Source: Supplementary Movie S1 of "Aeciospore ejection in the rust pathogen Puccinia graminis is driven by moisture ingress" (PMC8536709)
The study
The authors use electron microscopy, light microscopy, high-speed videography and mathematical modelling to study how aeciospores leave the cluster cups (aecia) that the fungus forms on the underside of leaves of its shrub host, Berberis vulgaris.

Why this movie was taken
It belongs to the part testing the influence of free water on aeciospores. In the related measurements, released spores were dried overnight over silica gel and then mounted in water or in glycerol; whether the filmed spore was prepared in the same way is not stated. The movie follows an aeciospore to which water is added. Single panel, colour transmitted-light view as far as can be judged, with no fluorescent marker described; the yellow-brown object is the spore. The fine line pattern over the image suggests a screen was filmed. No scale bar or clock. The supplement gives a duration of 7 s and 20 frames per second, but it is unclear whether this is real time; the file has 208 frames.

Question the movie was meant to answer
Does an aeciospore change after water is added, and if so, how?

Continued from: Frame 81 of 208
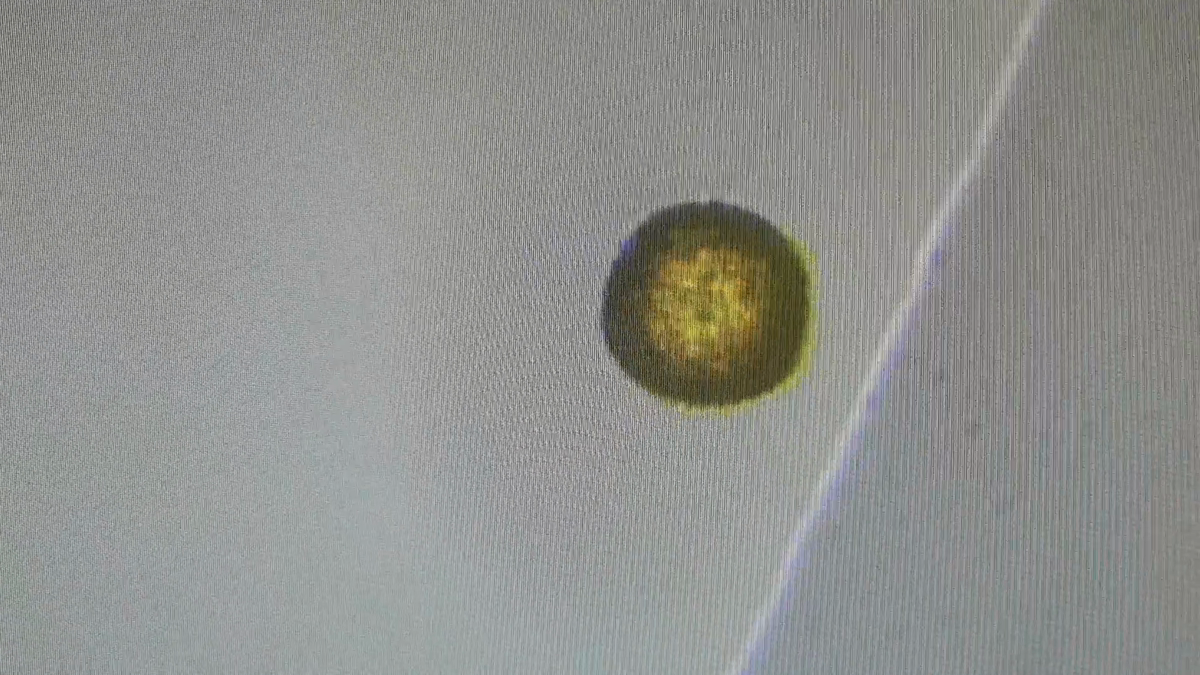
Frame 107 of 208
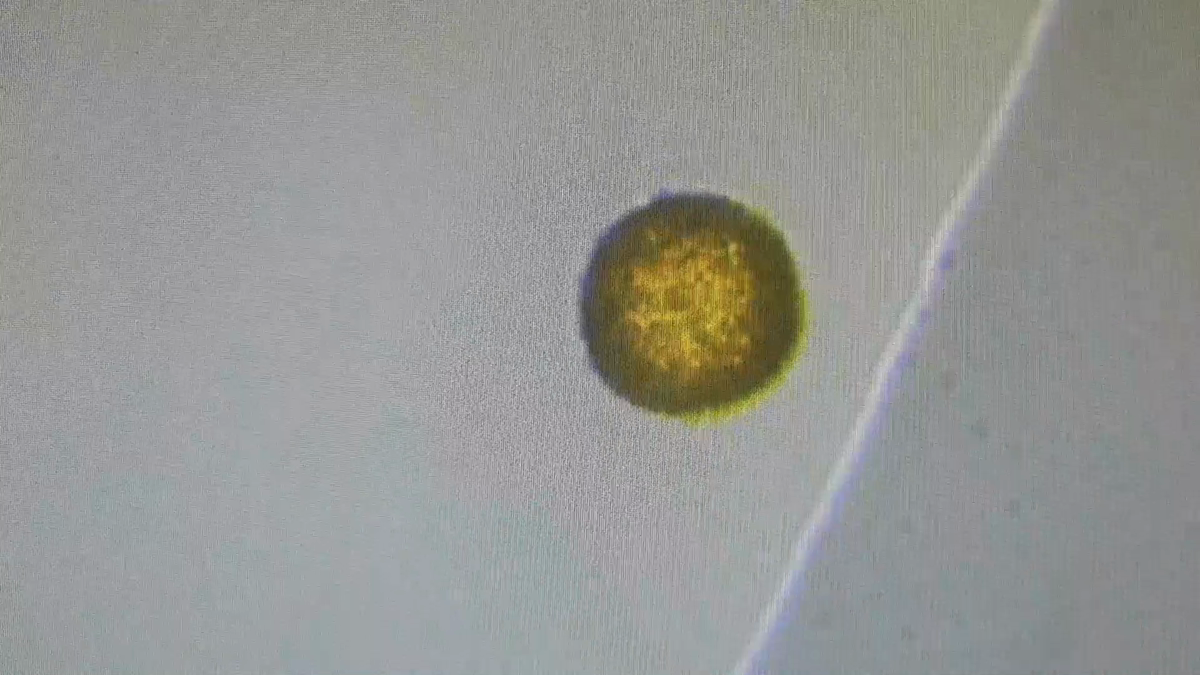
The spore is now clearly swelling as a whole, not just rounding its corners. From frame 81 to 107 (about 0.9 to 1.3 s if real time), its diameter grows by roughly 7 to 8%, in small steps and in all directions, and faster than between frames 55 and 81. For a near-sphere, that means about a quarter more volume. Tilt, which I kept open at frame 81, should not enlarge both axes together, and the steady sharpness of the nearby boundary argues against refocusing. With its flat faces already bowed out, the wall must now stretch or unfold, probably driven by osmotic water entry and perhaps eased by soaking of the wall.

The bright, granular centre widens by about 13%, more than the cell, while the dark rim keeps about the same thickness and so takes up a smaller share of the spore. Dilution of the cytoplasm would lower its refractive index and weaken the spore's lens effect, letting more lipid droplets show. The mottling itself is largely redrawn over this interval, which could be droplets moving apart or changed refraction. The deeper colour at frame 107 comes with a screen-wide shift. The spore also edges away from the boundary, so it is probably not firmly stuck down.

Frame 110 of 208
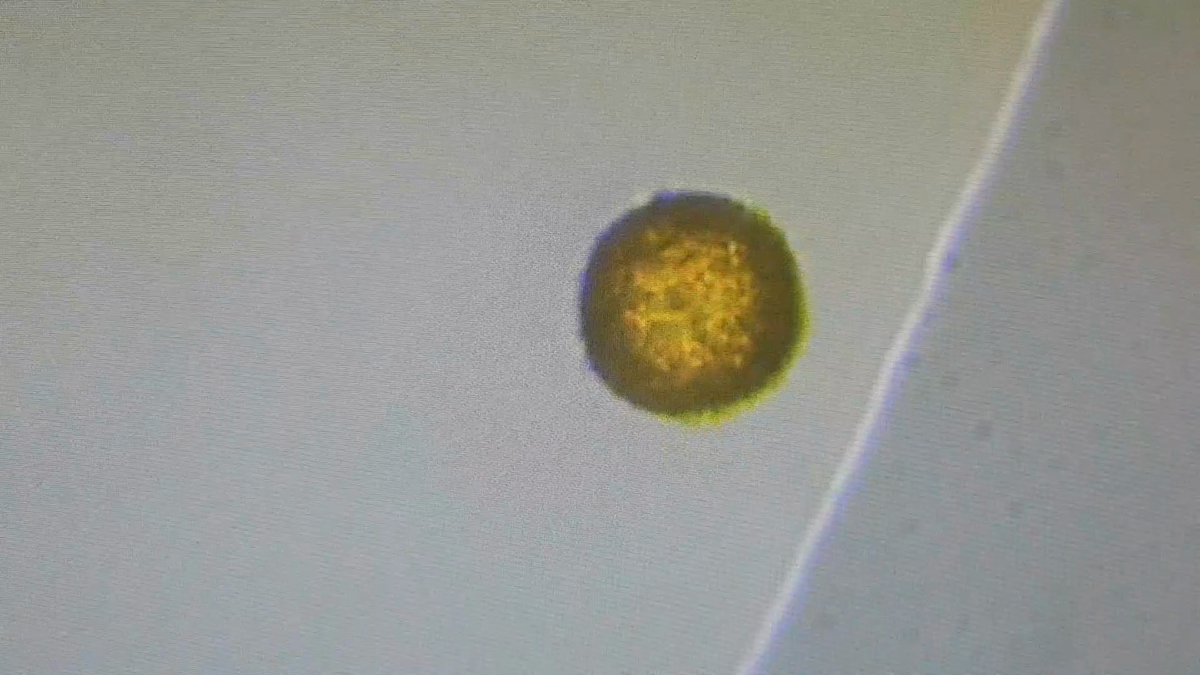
The spore is probably still swelling at much the same pace: over these three frames (about 0.1 to 0.15 s if real time), its diameter grows by a little under 1%, as the average rate since frame 81 predicts. The gain is close to the uncertainty of its soft margin, so on its own it would prove little, but it shows no sign that water uptake has stopped. The near-round outline also persists, so the wall is not springing back toward its flattened faces.

As the screen pattern fades, the granular contents become easier to see. The brighter grains and the darker patches between them keep their arrangement, so the spore is not rolling and its cytoplasm shows no visible streaming. The grains are probably carotenoid-bearing lipid droplets, held in dense cytoplasm. The small bump on the upper margin also stays put; it could be a wart cluster, a remnant of a corner or adhering material.

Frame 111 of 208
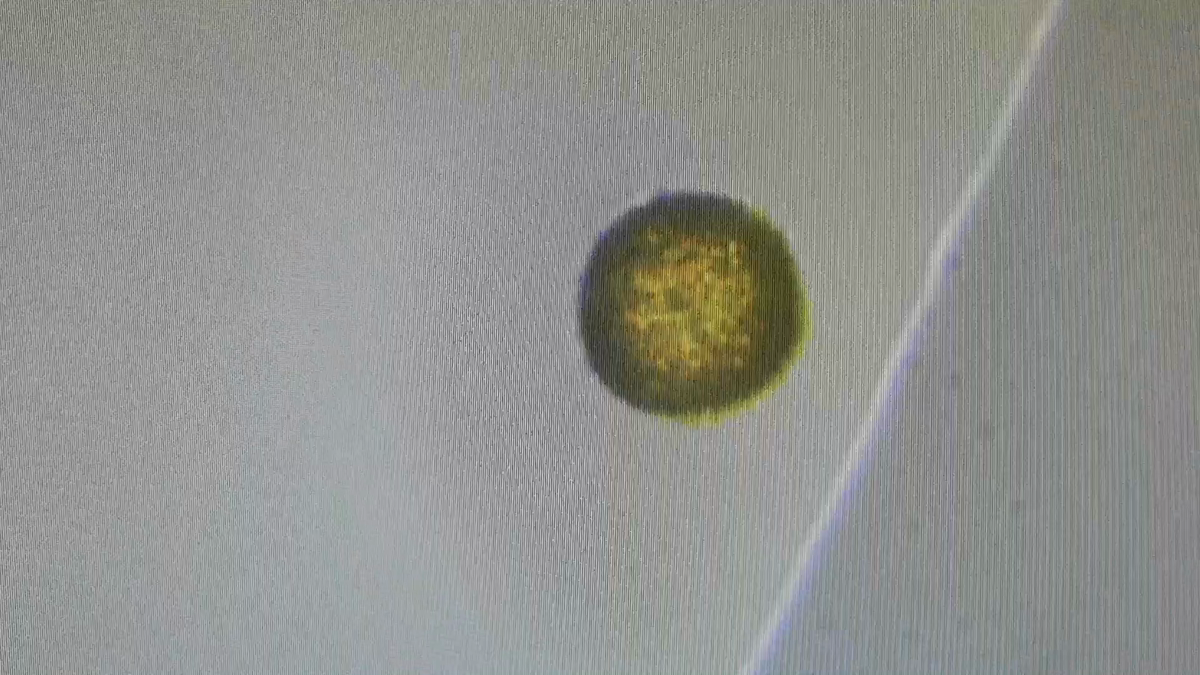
The spore stays swollen and nearly spherical, with no measurable growth in this single frame (about 0.03 to 0.05 s if playback is real time). At the average rate since frame 81, one frame should add only about 0.3% to the diameter, too little to detect at this soft margin, so slow water uptake may well be continuing.

The droplet-like grains, the darker patches between them and the small bump on the upper margin all keep their places, so the cell is neither rolling nor visibly stirring its cytoplasm. The contents turn duller and the rim darker only as the screen pattern returns across the whole field, so this does not show pigment leaking out or the wall thickening. The margin also remains continuous, with no visible sign that the wall has burst under turgor.

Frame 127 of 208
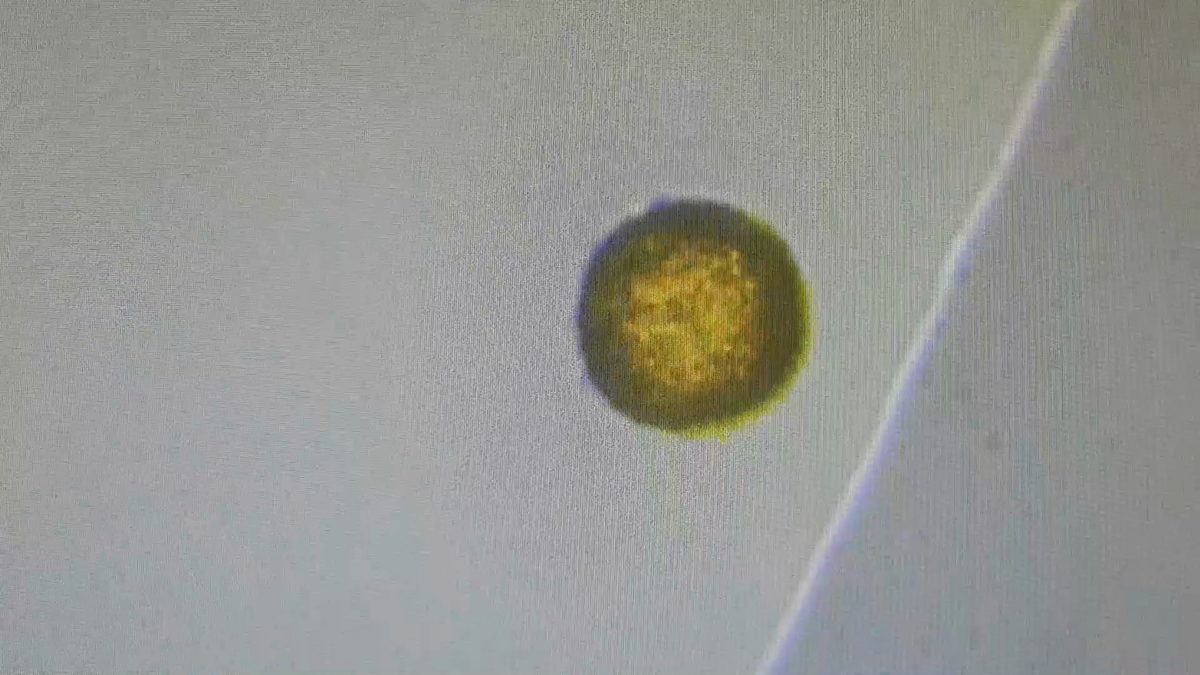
The spore is still swelling, but probably more slowly than before. From frame 111 to 127 (about 0.5 to 0.8 s if real time), its diameter grows by roughly 2 to 3% in both width and height, or about 8% more volume for a near-sphere. That is about half the average rate between frames 81 and 107, although the soft margin makes this estimate rough. Slowing is what osmotic uptake would predict: the stretched wall pushes back harder as turgor rises, while incoming water dilutes the solutes that draw it in.

The granular centre keeps about the same width this time, so the dark rim broadens slightly. This weakens my frame 107 idea that dilution was steadily weakening the lens effect; a swelling wall or changing refraction could also contribute. The main grains, patches and upper bump keep their arrangement, so the cell expands without rolling or visible streaming. Its margin remains unbroken, and the richer colour at frame 127 again follows a screen-wide shift.

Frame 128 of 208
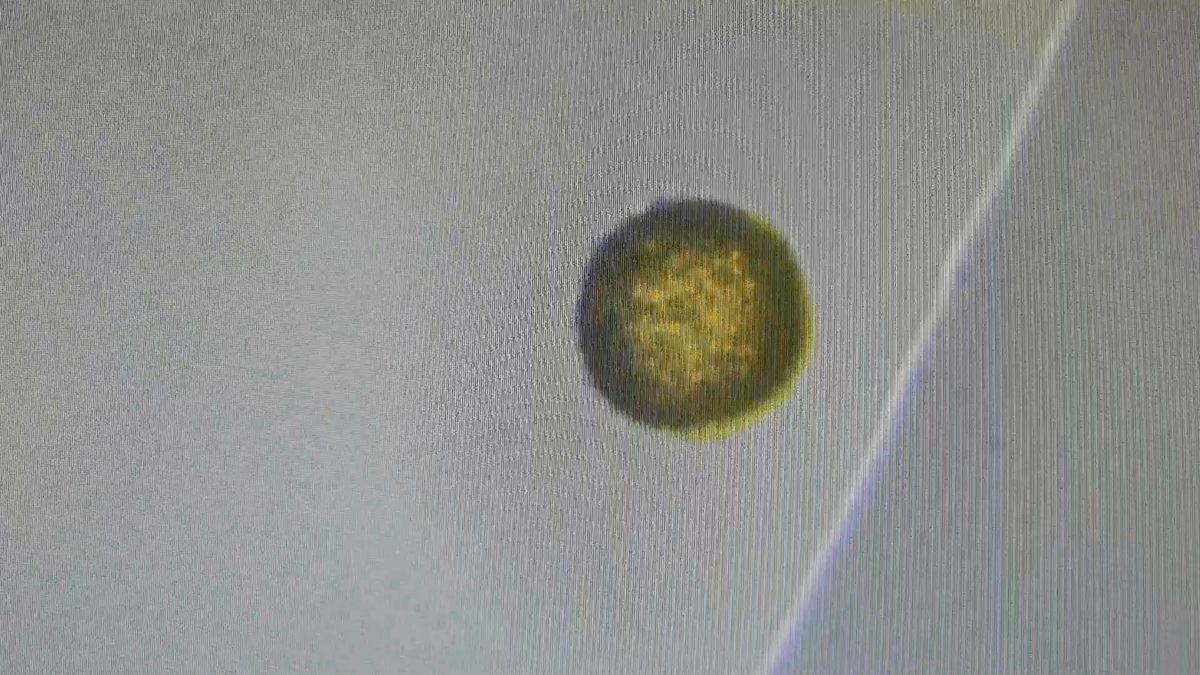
The spore keeps its swollen, nearly spherical form, with no measurable growth in this single frame (about 0.03 to 0.05 s if playback is real time). At the slowed rate since frame 111, one frame should add less than 0.2% to the diameter, so this pause cannot show whether water entry has reached balance with the wall's resistance or is still continuing.

The wall neither recoils nor breaks, so the gain made by frame 127 is holding. The main droplet-like grains and the upper bump keep their places, with no visible rolling or streaming. The darker patches between the grains stand out more and the contents look duller, but the screen pattern strengthens across the whole field at the same time, so neither pigment loss nor lipid movement follows. A tiny projection on the lower margin at frame 127 is no longer distinct, which is probably flicker rather than a wart being shed.

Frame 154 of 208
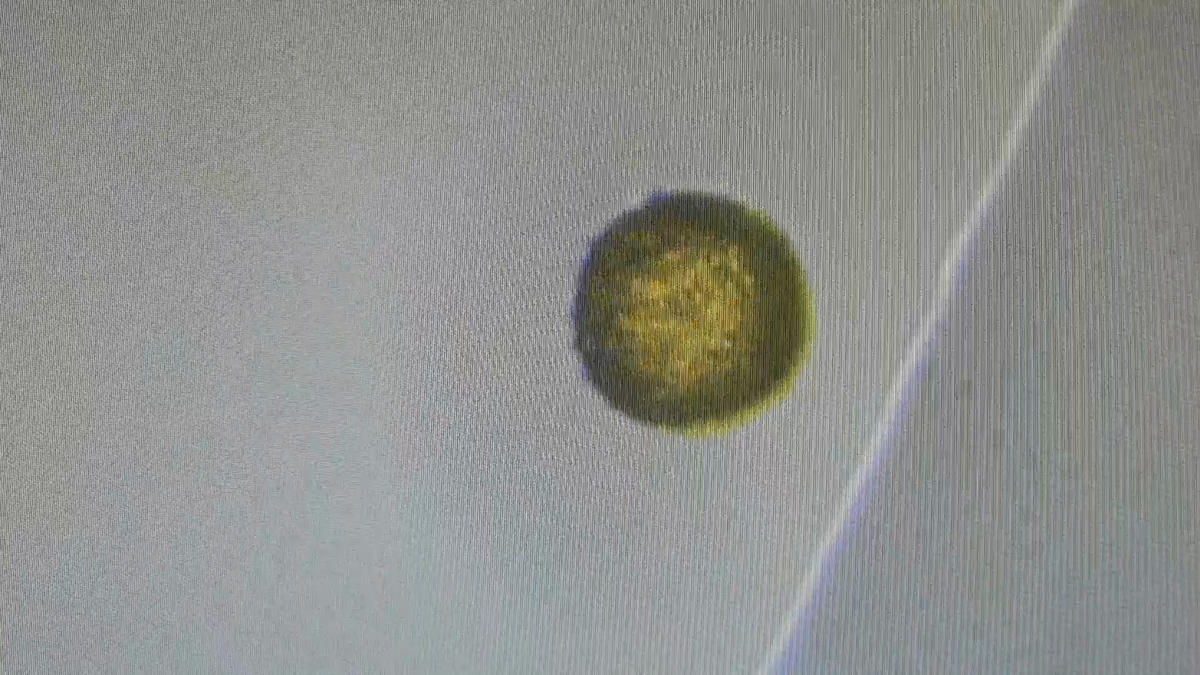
The spore is still swelling, and its growth keeps slowing. From frame 128 to 154 (about 0.9 to 1.3 s if real time), its width and height each increase by roughly 2%, which for a near-sphere means about 5 to 6% more volume. It needed only about 16 frames to make a slightly larger gain before frame 127, so expansion is probably running at about a quarter of its rate between frames 81 and 107. This fits the spore nearing a balance between osmotic water entry and the resistance of its stretched wall, but it has not clearly stopped.

The granular centre spreads slightly toward the side away from the boundary, and its droplet-like grains become less sharply separated. Dilution of the cytoplasm could loosen the packing of lipid droplets, but a small tilt or focus change could look the same. The upper bump keeps its place, which argues against marked rolling, and the margin shows no rupture or visible outgrowth of a germ tube.

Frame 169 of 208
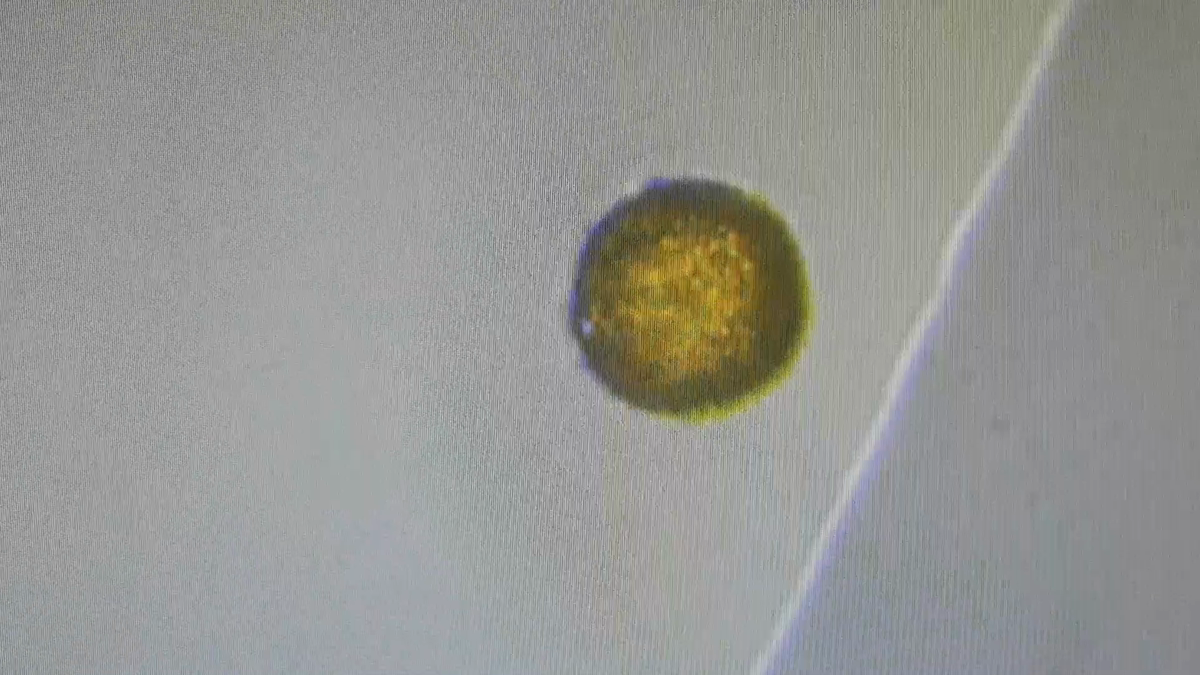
The spore has nearly stopped swelling, or is growing too slowly to measure here. From frame 154 to 169 (about 0.5 to 0.75 s if real time), its diameter grows by about 0.5%, within the uncertainty of its soft margin. The previous rate would have added only about 1%, so this fits continued slowing but does not prove that turgor and wall resistance have balanced. The spore keeps its near-spherical form, without rupture or recoil. Its small displacement is largely shared by the boundary, so it mostly reflects movement of the view.

A small bright spot just inside the margin farthest from the boundary is faint at about frame 160, distinct by about frame 164 and brighter still at frame 169, so it is not flicker. It may be a germ pore or its refractile plug, a gap between warts or a droplet brought into view by swelling or slight tilt; no separate body emerges there. The main droplet-like grains and upper bump keep their arrangement, which argues against rolling or streaming. The richer colour from frame 167 accompanies a screen-wide shift, so it does not indicate more carotenoid.

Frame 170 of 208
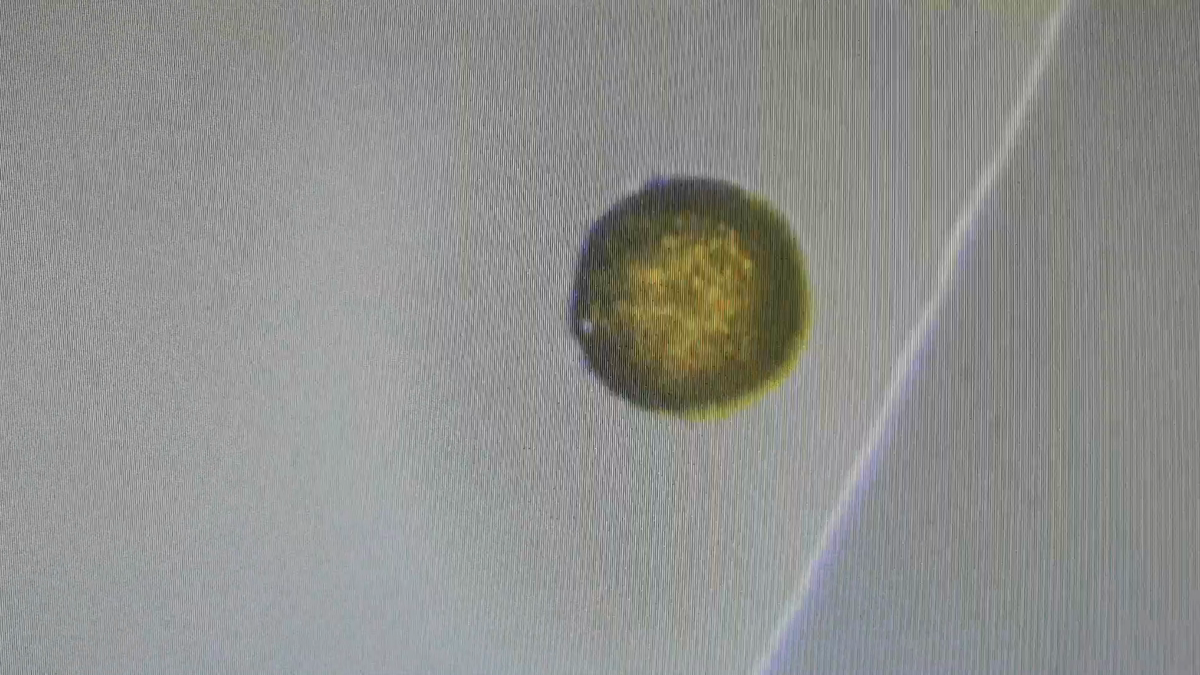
The spore holds its swollen, nearly spherical form, with no measurable growth in this single frame (about 0.03 to 0.05 s if playback is real time). At the slow rate since frame 154, one frame should add less than 0.1% to the diameter, so this stillness cannot show whether turgor and wall resistance have balanced.

The wall neither recoils nor ruptures, so the volume already gained is being kept. The small bright spot inside the margin farthest from the boundary stays in place, and no cytoplasm or germ tube emerges there; this fits a fixed wall feature such as a germ pore, but a stationary droplet would look the same. The upper bump and the broad arrangement of droplet-like grains also persist, giving no sign of rolling or streaming. The contents look duller and the granular centre slightly smaller only as the screen pattern strengthens, so neither pigment loss nor lipid contraction follows.

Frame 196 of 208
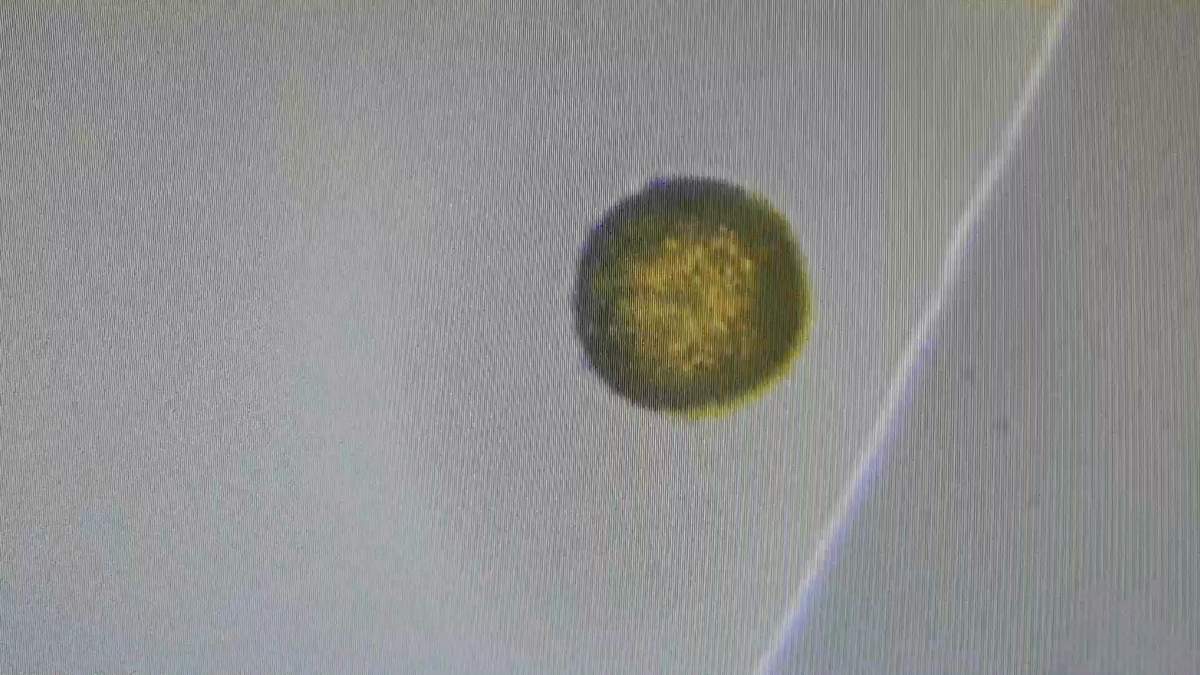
The spore has now probably reached its swelling plateau. From frame 170 to 196 (about 0.9 to 1.3 s if real time), it shows no measurable net growth: its diameter creeps up by about 0.5% until about frame 178, then slips back to just under its starting value. The same span before frame 154 brought a gain of about 2%. This longer pause is stronger evidence than the single-frame stills that the stretched wall now balances osmotic water entry, although very slow uptake would escape detection.

The bright spot at the margin farthest from the boundary brightens until about frame 178, is still plain at frame 181 and is almost gone one frame later; it does not return by frame 196. A slight local bulge of the margin beside it, about 1% of the diameter, flattens at the same time. The droplet-like grains keep their arrangement, so rolling is an unlikely cause. This weakens my idea that the spot was a fixed germ pore or an internal droplet. It may have been a loose refractile plug shed from a pore, as described in other rusts, or air trapped among the warts that dissolved or escaped; a slight focus change could also hide it. No departing body, leaking cytoplasm or germ tube is visible, and the wall stays intact.

